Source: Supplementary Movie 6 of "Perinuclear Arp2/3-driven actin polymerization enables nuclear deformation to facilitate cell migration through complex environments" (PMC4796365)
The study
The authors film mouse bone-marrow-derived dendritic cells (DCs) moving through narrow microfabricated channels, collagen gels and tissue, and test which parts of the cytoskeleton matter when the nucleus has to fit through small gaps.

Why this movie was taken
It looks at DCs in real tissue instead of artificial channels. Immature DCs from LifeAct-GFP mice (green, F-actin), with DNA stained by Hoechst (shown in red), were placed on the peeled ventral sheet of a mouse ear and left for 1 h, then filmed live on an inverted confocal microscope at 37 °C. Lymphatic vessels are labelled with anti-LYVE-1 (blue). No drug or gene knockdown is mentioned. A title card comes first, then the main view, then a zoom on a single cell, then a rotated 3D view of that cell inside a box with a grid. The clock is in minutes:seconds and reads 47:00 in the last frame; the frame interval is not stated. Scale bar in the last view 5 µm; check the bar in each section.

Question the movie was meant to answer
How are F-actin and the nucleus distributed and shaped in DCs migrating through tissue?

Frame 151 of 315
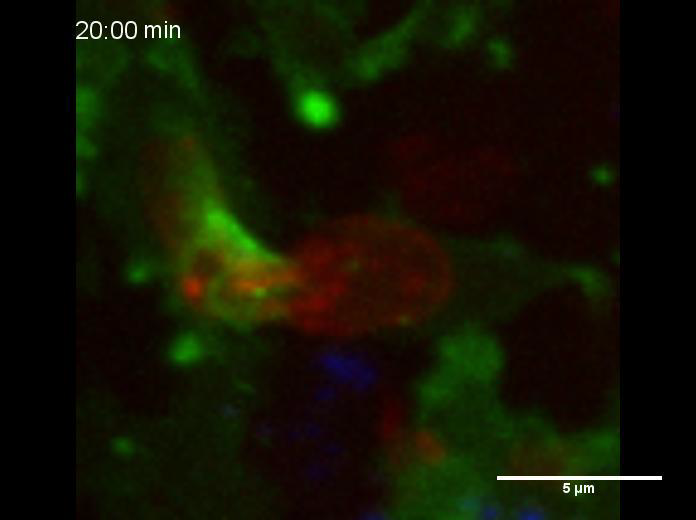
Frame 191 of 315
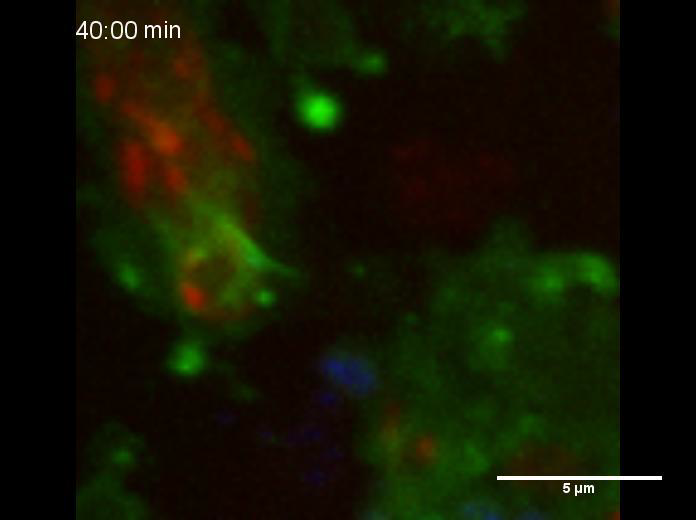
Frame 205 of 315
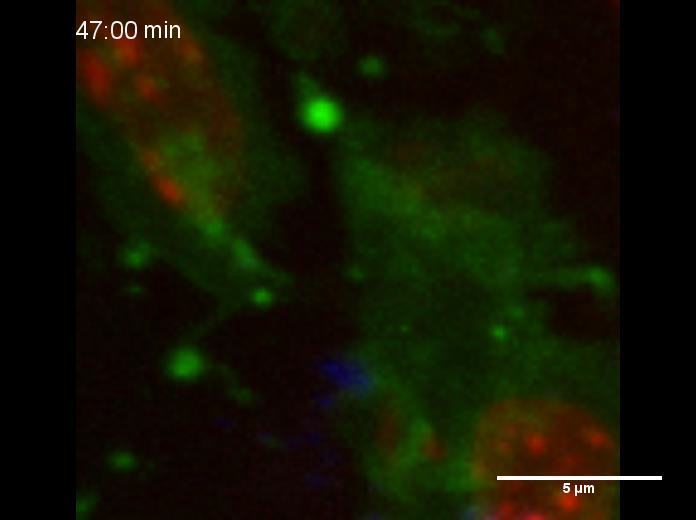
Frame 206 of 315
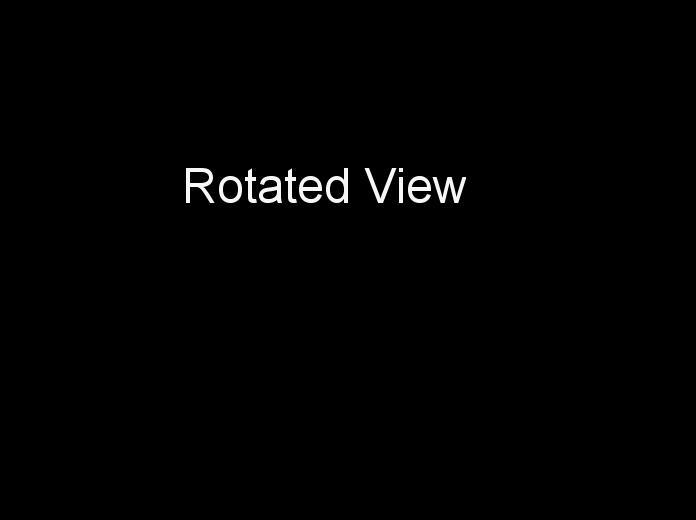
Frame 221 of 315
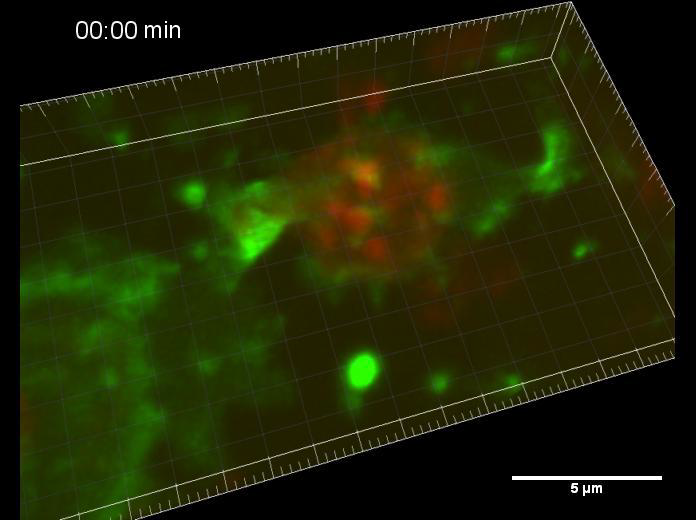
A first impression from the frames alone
Chromatin sorts during passage: chromocentres bunch and stretch in the neck between two dim lobes. Seen: diffuse Hoechst fills the process ahead from about 18:00-22:30, while several bright foci gather as parallel streaks in the neck at about 25:30-33:30; the rear body then looks dim and poor in foci. Later foci appear separately in the front lobe and round up. The order is therefore dilute DNA, dense foci, dilute DNA, not only heterochromatin lagging. Inference: stiff chromocentres may jam and set the rate, with release of each one allowing a step forward; or the foci may be attached to the envelope and be dragged in when it is pulled. Dim lobes could also lie partly out of focus.

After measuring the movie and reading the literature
Bright DNA clumps bunch in a nuclear bend
In one dendritic cell squeezing its nucleus round a tight bend in mouse skin, bright DNA clumps bunch and stretch in the narrow part, and most of that pattern can be predicted from where the clumps already lay in the nucleus, so active sorting or jamming is not shown.

Mouse nuclei carry bright Hoechst clumps, chromocentres, where repeat DNA is densely packed (established knowledge). In the one boxed dendritic cell, the nucleus turns a corner through a narrow actin-rich neck. The reader's description holds: a dim process leads, clumps gather in the neck as parallel streaks at about 20-34 min, the rear sac is dim, and clumps later appear in front. At 26-30 min the neck holds 42% of projected DNA signal but 80% of clump signal, and its background level has more than doubled. Bleed-through and gain drift are too small to cause this.

Is it sorting? The decisive test, volume-summed Hoechst, cannot be run on a projection. What can be tested is order. Before passage the clumps already sat mid-nucleus behind a dim process. I gave each clump pixel a coordinate, the fraction of DNA behind it. Pushing the starting order through predicts 0.65 of clump signal in the neck at 26-30 min, against 0.80 seen, so much of the pattern is inherited. An excess remains in 15 of 16 comparisons (four clump definitions, four time windows), which speaks against pure transport. Part of it follows from one rear clump fading: without the rear two deciles the excess disappears for the two relative definitions (arithmetic); the absolute ones were not retested. Tracks that slip rearward also speak against strict order, but identities swap.

Movie 3 gives one more cell. Its three main clumps have coordinates near 0.29, 0.53, 0.76 before and 0.25, 0.57, 0.75 after, with shifts of up to about 0.13 during passage. Halfway through, the brightest clumps lie at the two ends, not the neck, although median signal is still highest in the neck. So clump bunching recurs in 0 of 1 and stretching in 1 of 1.

Do clumps set the pace? DNA flux falls from 0.027 to 0.019 per min and the rear edge slows while they pack, which fits a jam. Both recover before the clumps leave, and the clumps deform. One event cannot decide. The dim front may be chromatin beyond a torn lamina, shown by the paper in channels; there is no lamin label here.

The paper uses this movie for actin, plots denser DNA where the nucleus is thinner, and describes nucleoplasm as a flowing viscous liquid. The nearest study opened maps chromatin flow with deforming, lagging nucleoli in confined cancer cells. What is left is one tissue example with chromocentres. Bunching and stretching are seen; sorting, jamming and dragging are untested or unsupported.

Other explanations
1. Stiff foci jam the neck and set the rate (about 12%; 1 event). For: DNA flux past arc 260 falls from 0.027 per min at 20-22 min to 0.019 at 26 min while foci pack, then reaches 0.042 at 38; the rear edge slows from 6.9 to 3.1 px/min at 22-28 min, then speeds to 19.4 at 38. Against: both recover by 30 min, before the cluster leaves at about 34-36 min; foci deform; late acceleration is expected as the rear empties; no stepwise release resolved. The decisive tests (many cells, softening) cannot be run.
2. Envelope-attached foci dragged in (about 5%). Some foci lie near the edge; no envelope marker, so untested.
3. Leading dim lobe as chromatin beyond a ruptured lamina (about 30%, compatible with the best explanation). For: Fig. 5a-e shows lamina rupture at the tip in channels; front level 19.7 against rear 31.2 at 12 min. Against: no lamin label here; the lobe later fills to the rear's starting level.
4. Depth, focus or thinning dims the lobes and hides foci there (about 40% for a large part). For: projection only; rear focus fades. Against: same pattern in the rotated view, although that is the same data.
5. Bleed-through or gain artefact (under 3%): measured and too small.

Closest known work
Nearest opened: PMC11574006 (keyword passages): confined cancer cells; chromatin flow mapped by image velocimetry, nucleoli deform and coalesce and often lag, perinucleolar chromatin compacts, trailing half more heterogeneous. Same: dense bodies embedded in chromatin deform and lobes differ. Differs: H2B and nucleoli, 2 um device, many cells. Left as new: chromocentres followed through a bend in tissue in one DC.
PMC4796365 (source, opened): denser DNA where the nucleus is thin; foci visible but not analysed in passages read.
PMC6257957 (opened at keyword passages): neutrophil-like cells through pores; Hi-C shows inactive chromatin contacts altered with compartments kept; argues heterochromatin behaves as viscous droplets that stay demixed. No live foci.
PMC12867410 (review, opened at passages): cites constriction compacting chromatin and excluding mobile factors (Irianto 2016, PMC5156542, could not be opened).
PMC4490570 (abstract only): chromatin tethering and nuclear mechanics. PMC13060922 (abstract only): nuclear blebs marked by low DNA density.

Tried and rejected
Individual focus tracks in the neck: rejected as proof of pinning because foci merge and identities swap. Absolute DNA-behind values: affected by gain wobble, so fractions were used. First, kinked axis gave stripes; replaced by a smooth one. Whole-nucleus check after passage in the main view (a check picture): too small and compressed to score foci. Movies 5, 7, 8 and 10: foci not resolved. Rear-edge step test: motion is smooth and n = 1, so not decisive. My earlier wording that Movie 3 has only diffuse, dimmer DNA in its neck was too strong: its median neck signal is the highest.

